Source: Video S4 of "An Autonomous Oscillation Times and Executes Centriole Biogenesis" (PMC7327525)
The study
The authors film living syncytial Drosophila embryos, in which many nuclei and centrioles share one cytoplasm, and follow fluorescent Plk4, a kinase that regulates centriole formation, under normal and altered cell-cycle conditions.

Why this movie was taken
It is the long-depletion condition. The embryo was injected with double-stranded RNA against the mitotic cyclins A, B and B3 early, at about nuclear cycle 2-4, roughly 90 min before filming, to suppress the cell-cycle oscillator more fully than a later injection would. It carries two copies of Plk4-mNeonGreen (shown in grey), expressed from the Plk4 promoter in a Plk4 mutant background; the bright dots mark Plk4 at centrioles. Both panels show the same embryo on a spinning-disk confocal: left, a maximum projection of slices with centrioles in focus; right, of slices with nuclei in focus. Bleach-corrected, background not subtracted. One stack every 30 s; printed clock (min:s) from 00:00 to 59:30. Scale bar 15 µm.

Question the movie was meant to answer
How do centrioles, their Plk4 signal and the nuclei behave over time when the mitotic cyclins have been depleted early and for long?

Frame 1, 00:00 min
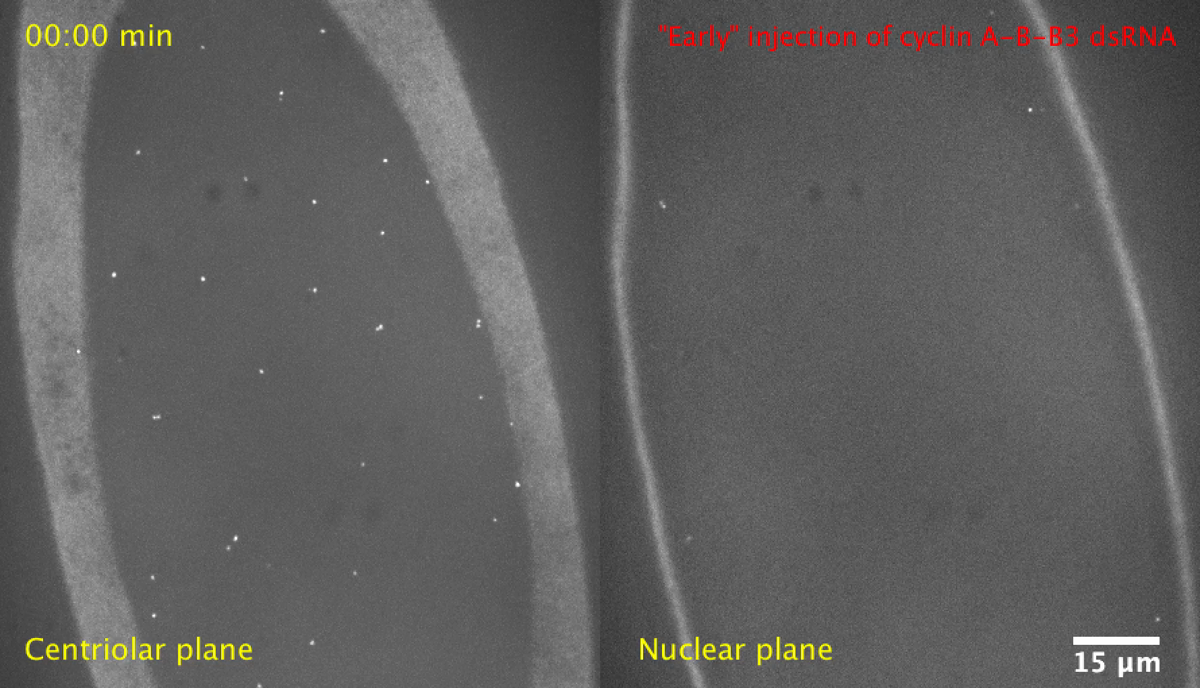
The early fly embryo is a single cell in which nuclei and centrioles share one cytoplasm. Normally, Cdk–cyclin activity drives rapid, near-synchronous nuclear cycles, and each centriole templates one daughter per cycle. Plk4 starts that daughter: it is recruited to the mother centriole and marks the assembly site. In cycling embryos its centriolar level rises and falls each cycle. Depleting cyclins A, B and B3 asks whether Plk4 recruitment and centriole duplication need the mitotic oscillator or can continue without it.

About 90 min after injection at cycle 2–4, an untreated embryo would probably be near the end of its syncytial divisions, with a cortex densely packed with nuclei. Here, the cortex holds only about 30 scattered Plk4 points and no regular nuclear array, which fits nuclear divisions having stopped early. A few faint, paired dark patches recur with the same spacing in another embryo of this study, so they are probably optical shadows, and no centriole has a visible nucleus beside it.

The centrioles still hold Plk4, at unequal levels. Most are single dots, while several are close doublets, perhaps recently separated mother–daughter pairs or chance neighbours. One frame cannot show whether they are duplicating or whether their Plk4 is oscillating.

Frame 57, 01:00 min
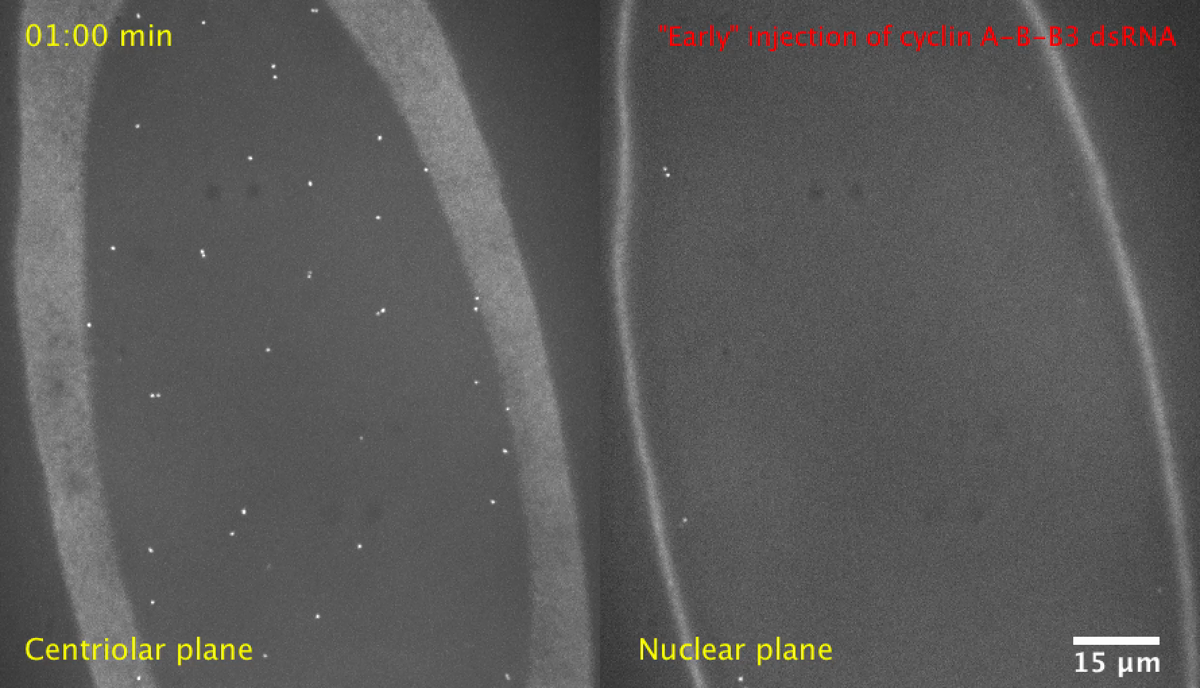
Several centriole doublets are moving apart, which favours genuine mother–daughter pairs over chance neighbours. The pair beside the cortical band widens steadily from under 1 µm to nearly 2 µm, another near the top of the field resolves into two Plk4-positive points, and one dot now appears as two. Other doublets hardly widen, so separation is not uniform. These pairs have probably disengaged and are being moved apart by microtubules or local cytoplasmic flow. This shows separation, not yet assembly of new daughters; any Plk4 change is too brief to separate from focus.

The centrioles also drift together along the embryo's long axis, mostly by 3–5 µm, while its outline stays put, so the cytoplasm is probably streaming and carrying them.

The paired dark patches remain fixed in both planes as the centrioles move past, as expected of optical shadows rather than nuclei. No clear nucleus is visible.

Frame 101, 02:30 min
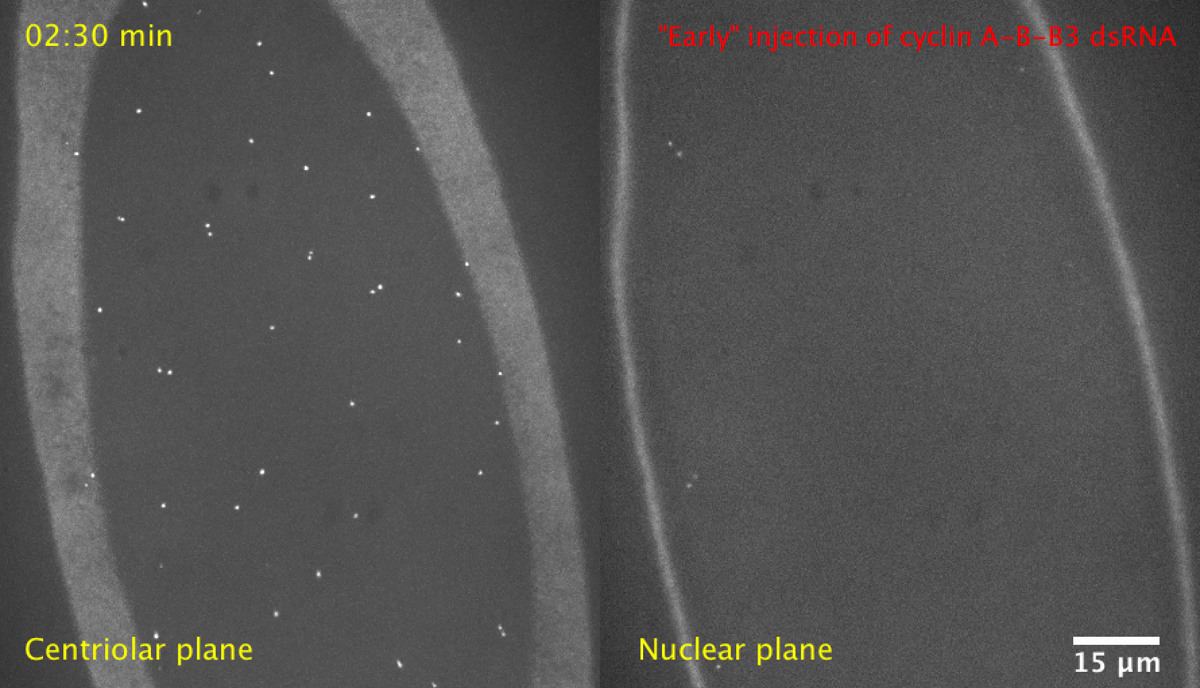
Disengaged centriole pairs keep moving apart, at very different rates. The pair beside the cortical band opens from about 2 to nearly 6 µm in 90 s, and the pair near the top of the field does much the same. Three closer doublets only reach 1.5–2 µm, another stays tight, and one former single dot now resolves into two. Separation is therefore not in step across the shared cytoplasm.

The centrioles still stream along the embryo, those at the downstream end of the view moving least (about 3 µm, against 7–8 µm upstream). Such a flow should push neighbours together along the axis, yet some pairs open along it, so bulk flow alone, which I offered earlier, is now a weaker explanation. Each centriole probably organises its own microtubules, with motors pushing or pulling partners apart, as in normal centrosome separation.

Partners keep Plk4 as they part, but no nucleus appears between them. New daughter assembly is still unproven.

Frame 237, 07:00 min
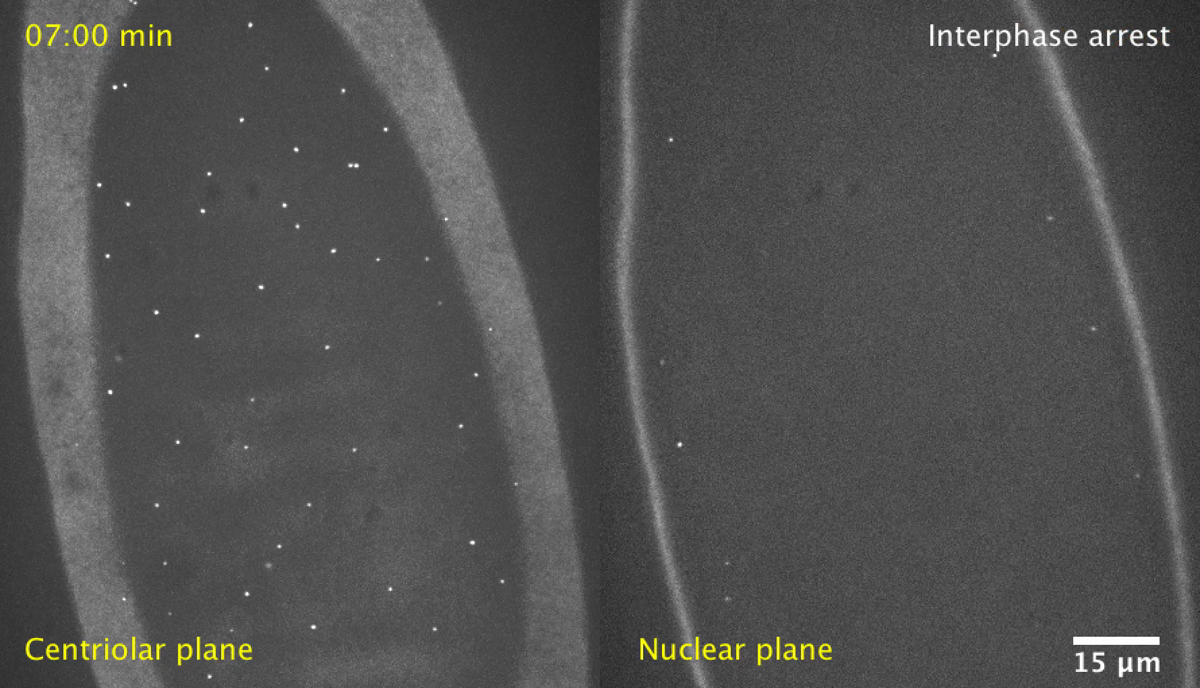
The centrioles are still disengaging in an embryo that the authors label "Interphase arrest", and no nucleus appears in the nuclear plane. The doublets that lagged earlier have now opened, so they were late rather than stuck. Two of them go from under 2 µm to about 8 µm, fast between 03:00 and 05:30 and then levelling off, while others reach 4–6 µm. Meanwhile two former single dots near the top of the field become new doublets 1–2 µm apart. Pairs therefore split one after another, which suggests local control at each centriole rather than a global cue.

The shared drift stalls in the last minute, yet opened partners stay apart. Microtubule asters probably push them to a characteristic spacing, which again argues against flow alone.

Some centrioles in the lower centre dim as a diffuse haze appears around them, more likely a focus shift than Plk4 loss. Late splitting of single dots fits continued duplication, but the assembly of new daughters is not yet shown.

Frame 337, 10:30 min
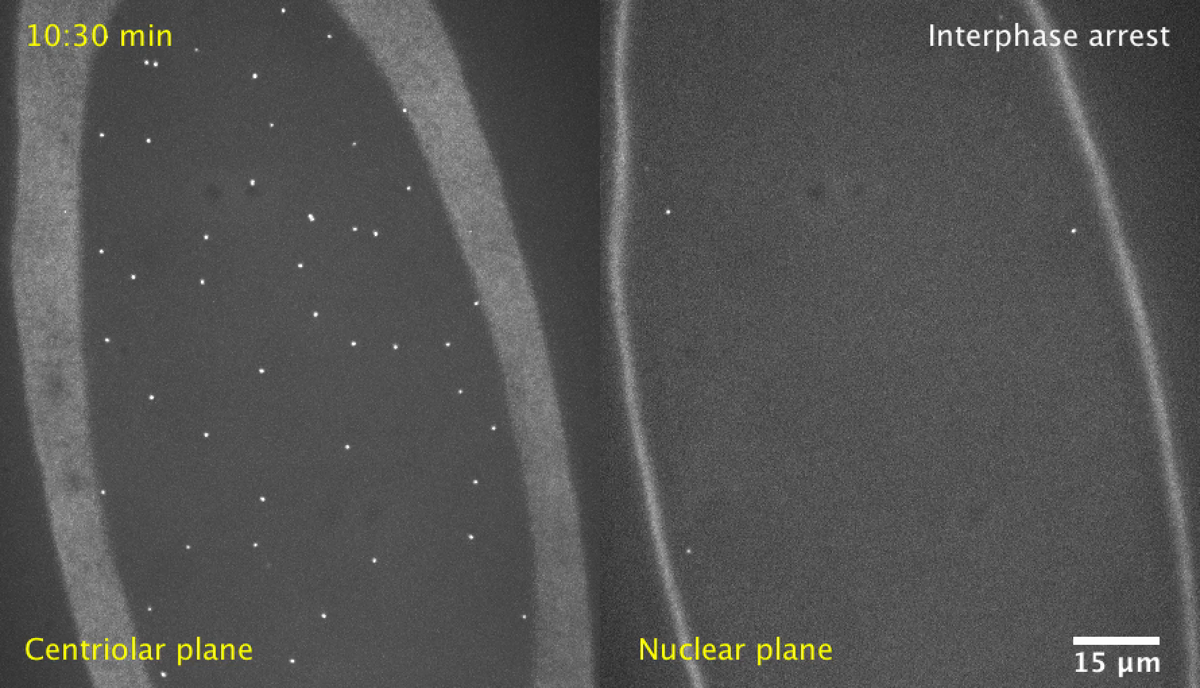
The centrioles are still separating one pair at a time, with no nucleus appearing in the nuclear plane. The late-splitting doublet near the upper left flank opens from about 2 to 8 µm, another near the upper right flank from about 1 to nearly 4 µm, and a central pair from roughly 4 to 9 µm. Meanwhile a bright single dot has become elongated, probably the next pair beginning to resolve. This staggered timing, in an arrested cytoplasm, further supports local control.

The cytoplasmic drift has reversed: it now runs toward the lower end, carrying upper centrioles about 11 µm and lower ones about 19 µm. With the leading centrioles moving farther, the cytoplasm is stretched along its axis, where the earlier flow toward the upper end compressed it. That stretch should still add well under 1 µm to a close pair, and pairs have opened under both flow directions, so microtubule-based forces probably do most of the separating.

The dimmed lower centrioles regain bright Plk4 signal as they drift on and the haze fades, supporting a focus or optical effect rather than Plk4 loss. Synchronous Plk4 cycling is not evident here, and separation still does not prove new daughter assembly.

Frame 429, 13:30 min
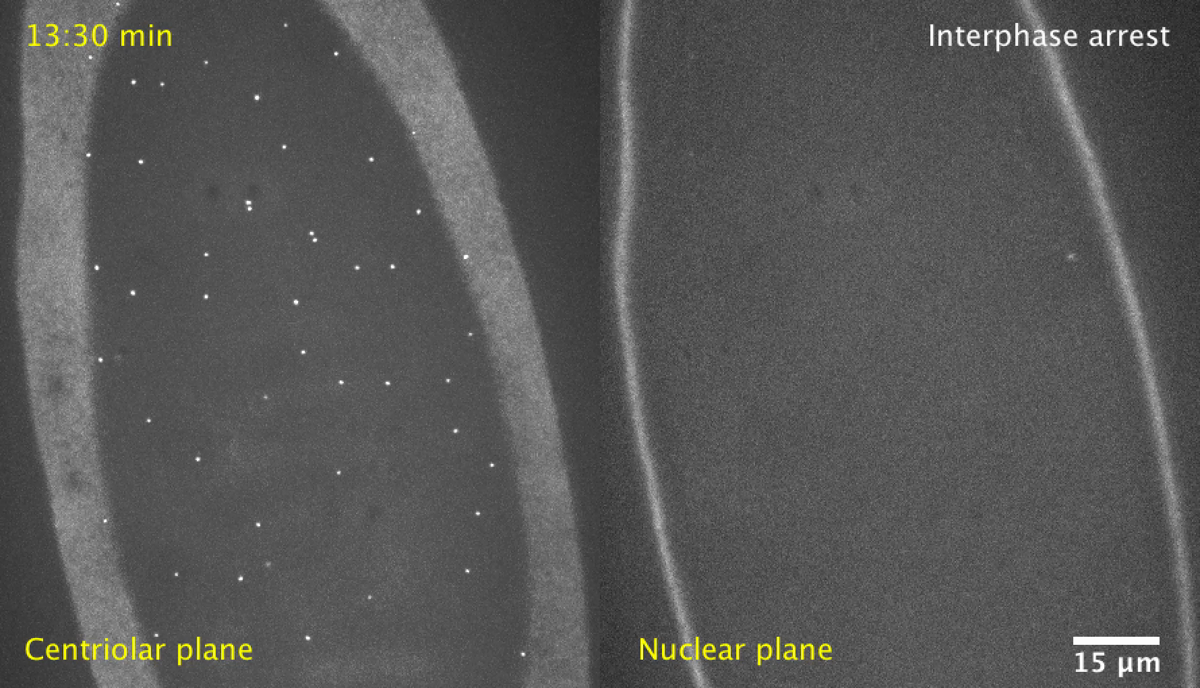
Separation continues one pair at a time. The elongated centriole noted earlier has resolved into two Plk4 points about 1 µm apart. A nearby bright single dims, then reappears from 11:30 as another doublet that is still only about 1 µm wide at 13:30. The close pair at the upper left flank opens from about 1.5 to 5 µm, mostly after 11:30. An upper central pair has already gone from about 3.5 to 6 µm by 11:30 and then holds, so the pairs share a fast opening and a plateau but not a start time. This is what asters pushing to a preferred spacing would probably produce. The tight 1 µm stage may mark recent disengagement.

The shared drift slows to roughly 3–7 µm, yet opening continues, again pointing away from flow as the main force. One centriole near the right flank brightens in the centriolar plane while fading from the nuclear plane, so depth, rather than Plk4 recruitment, explains that change. Still no nucleus is visible, and daughter assembly remains unproven.

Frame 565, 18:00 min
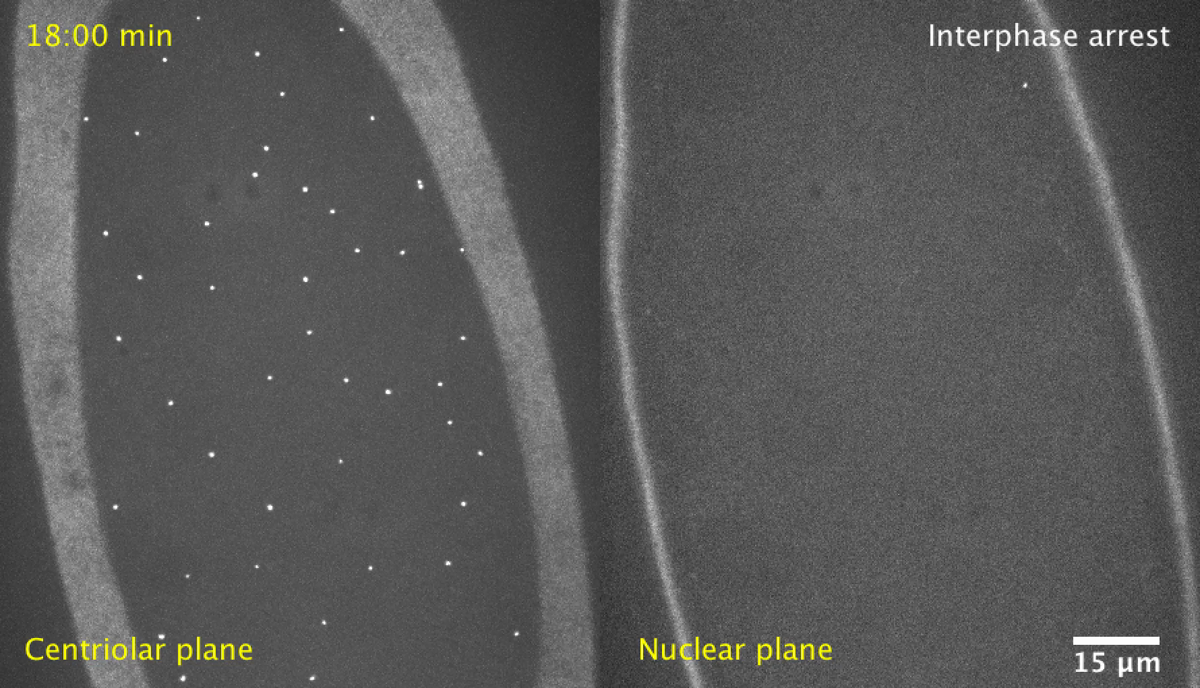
The two tight centriole doublets in the upper centre have now separated, after lingering at about 1-2 µm until around 15:30. They then open faster: one pair goes from about 2 to 5 µm and its neighbour from about 3 to 6 µm between 16:30 and 18:00. A slow disengaged stage followed by rapid separation fits growing microtubule asters, or motors, taking over once partners are far enough apart. Both opened at nearly the same time, so close neighbours may share a local cue even though the field as a whole is not in step.

A single dot near the right flank probably becomes a new doublet, about 1 µm wide, so splitting continues without mitosis.

The cytoplasm resumes streaming toward the upper end after 15:30, carrying upper centrioles 7-9 µm but central ones only a few. That gradient would stretch a close pair by only a fraction of a micron. Separated partners keep Plk4, and still no nucleus appears. Daughter assembly remains unproven.

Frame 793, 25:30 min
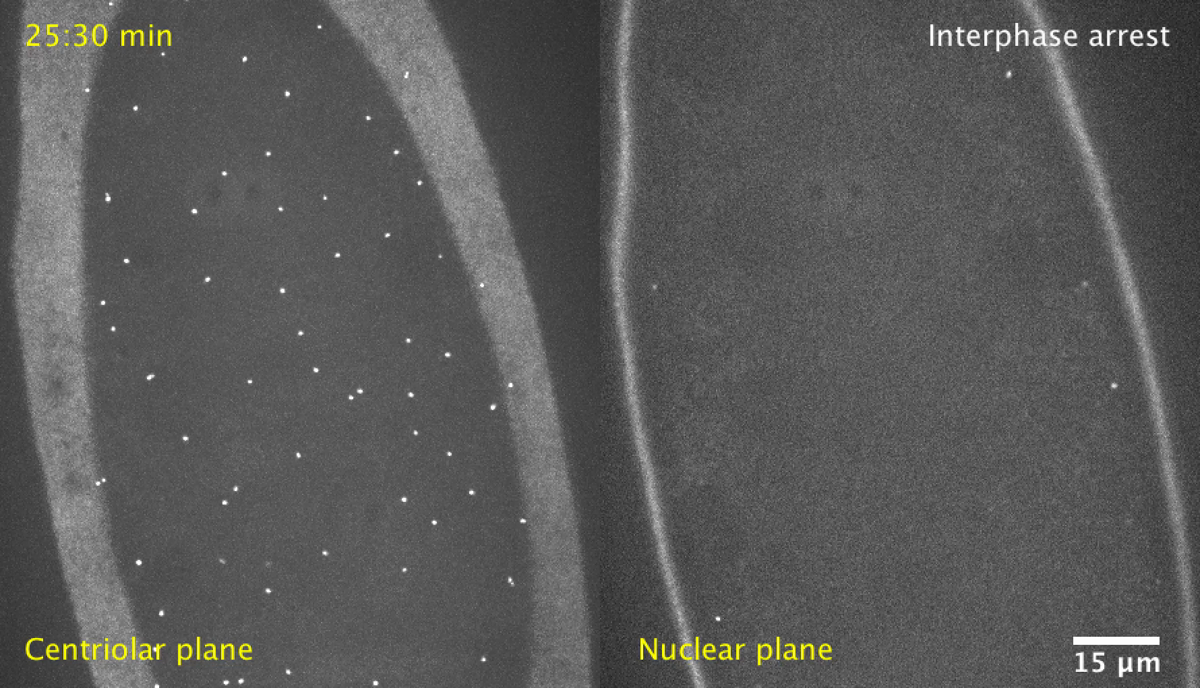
Centrioles now disengage in a burst, after only a few new starts between 07:00 and 18:00, and the population visibly grows. Roughly 45 Plk4 points become about 65, against about 30 at the start. Some of these splits are second rounds: the central centriole that left its partner between 00:30 and 05:30 splits again at 23:30, and the survivor of the first pair beside the right cortical band does so at 20:00. A separated partner should need a new daughter before it can split, so this is much stronger evidence of duplication than the count, although no structural marker shows the daughter.

The pairs keep the slow, fast, then holding course. The right-flank doublet opens to about 6 µm by 21:00–21:30 and holds near 7 µm, and a left-flank single resolves by 20:30 and reaches about 5 µm. Before they resolve, several of these dots brighten to about twice their earlier Plk4 level over some 10 min, then dim as the partners part. Neighbours do not all change together, so depth is an unlikely cause.

Faint, round, Plk4-poor bodies roughly 10–15 µm wide appear in the nuclear plane near both flanks. They are probably nuclei excluding Plk4, and none divides.

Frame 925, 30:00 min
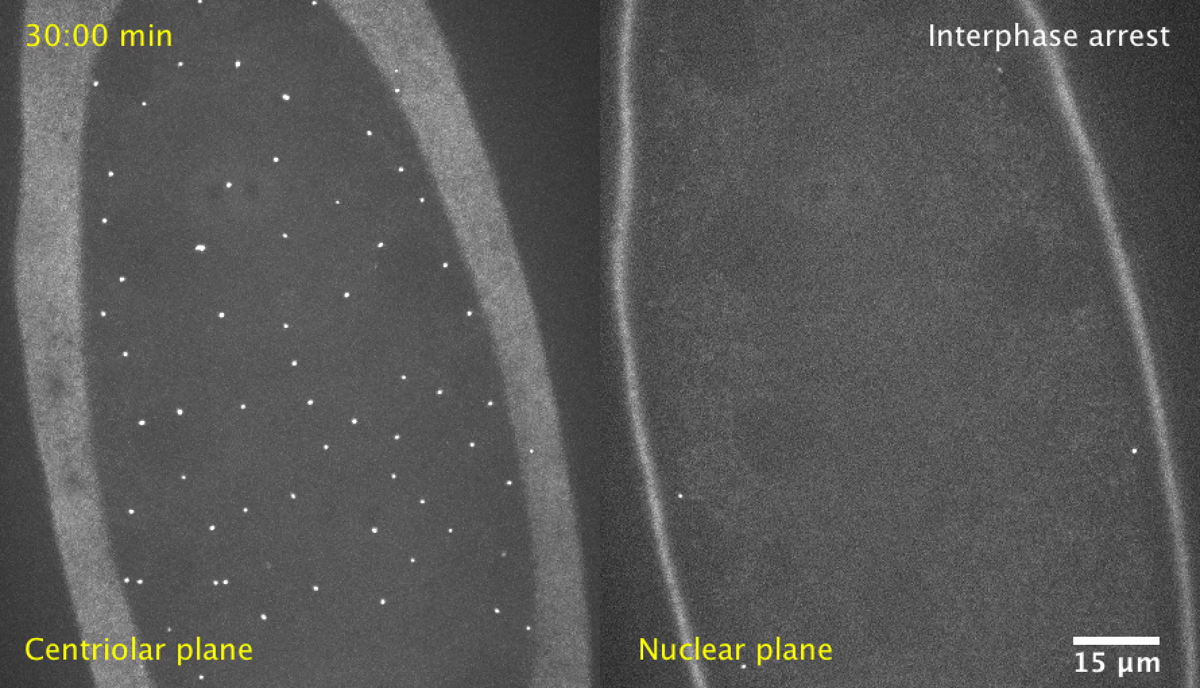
Centriole pairs keep splitting on individual schedules but follow the same course: a tight stage, fast opening, then a hold. The lower central-left pair opens from about 3 to 7 µm by 27:30 and stays near 6.5 µm. The left-side doublet lags, about 2 µm at 28:30, then reaches almost 7 µm in 90 s. A central pair goes more steadily from 2 to 6.5 µm. In explants of arrested embryos, asters repel poorly below about 3 µm and separate fastest near half their final distance (PMC10911390), so growing asters would explain this course and the even spread of centrioles.

All three pairs come from centrioles that had already left a partner in the first 7 min, so this is a second round of splitting some 20–26 min after the first. It strongly favours new daughter assembly, even though the visible total holds in the mid-sixties. New starts follow behind: two lower-left singles become doublets about 2 µm apart, and a bright upper-left dot is elongating after its Plk4 signal has risen nearly twofold since about 20:00.

Streaming carries central and lower centrioles 5–6 µm toward the lower end, less than half of it after 29:00. Round Plk4-poor bodies, probably nuclei, are now visible at several places in the nuclear plane, and none divides.

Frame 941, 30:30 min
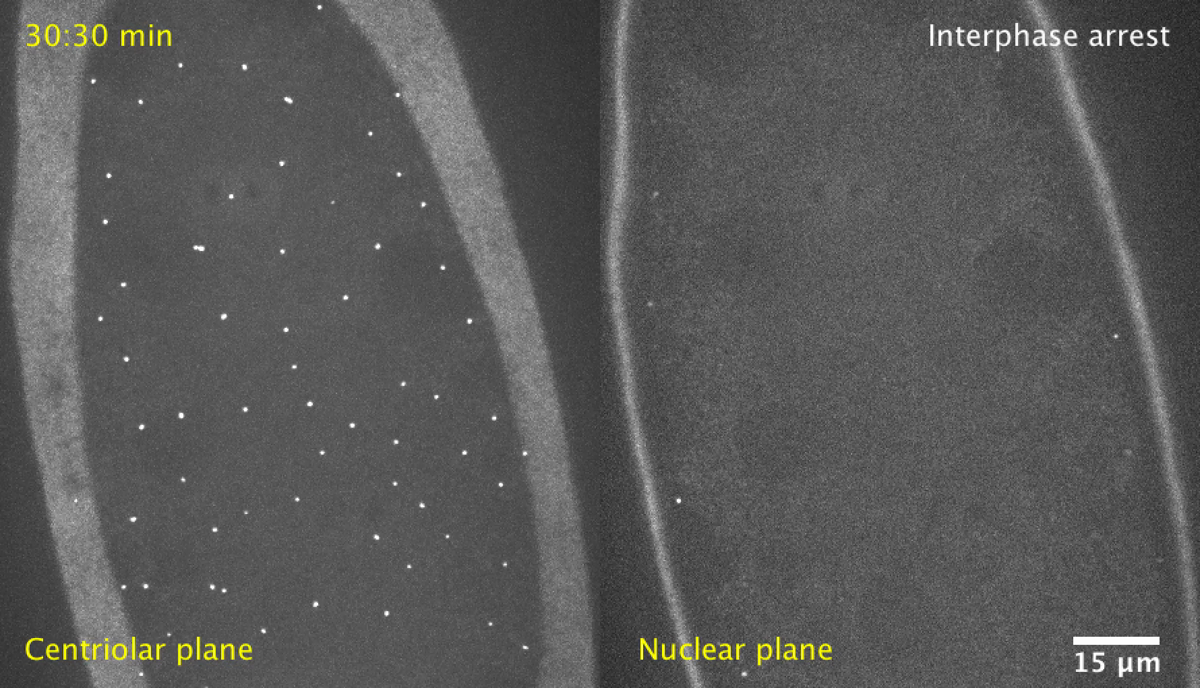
The leading lower-left centriole pair is now in its fast opening stage, going from about 2.5 to nearly 4 µm in 30 s, while its close neighbour stays near 2 µm. Nearby pairs in the same arrested cytoplasm therefore still run on individual schedules. The bright upper-left dot that was elongating has become two touching Plk4 points about 1 µm apart, the start of another separation. That centriole already left one partner between 01:00 and 06:00, so it is splitting for a second time.

Streaming is modest and uneven, from under 1 to about 3 µm. The upper flanks also bulge outward by roughly 1 µm, so cortical contraction elsewhere may be moving the cytoplasm.

Centrioles are changing depth too: one at the right flank fades from the nuclear plane as it brightens in the centriolar plane, which is movement rather than Plk4 recruitment. A few others newly appear at the flanks in the nuclear plane, so entry from outside the imaged slices remains a real contributor to centriole counts. The round Plk4-poor bodies in the nuclear plane persist and do not divide.

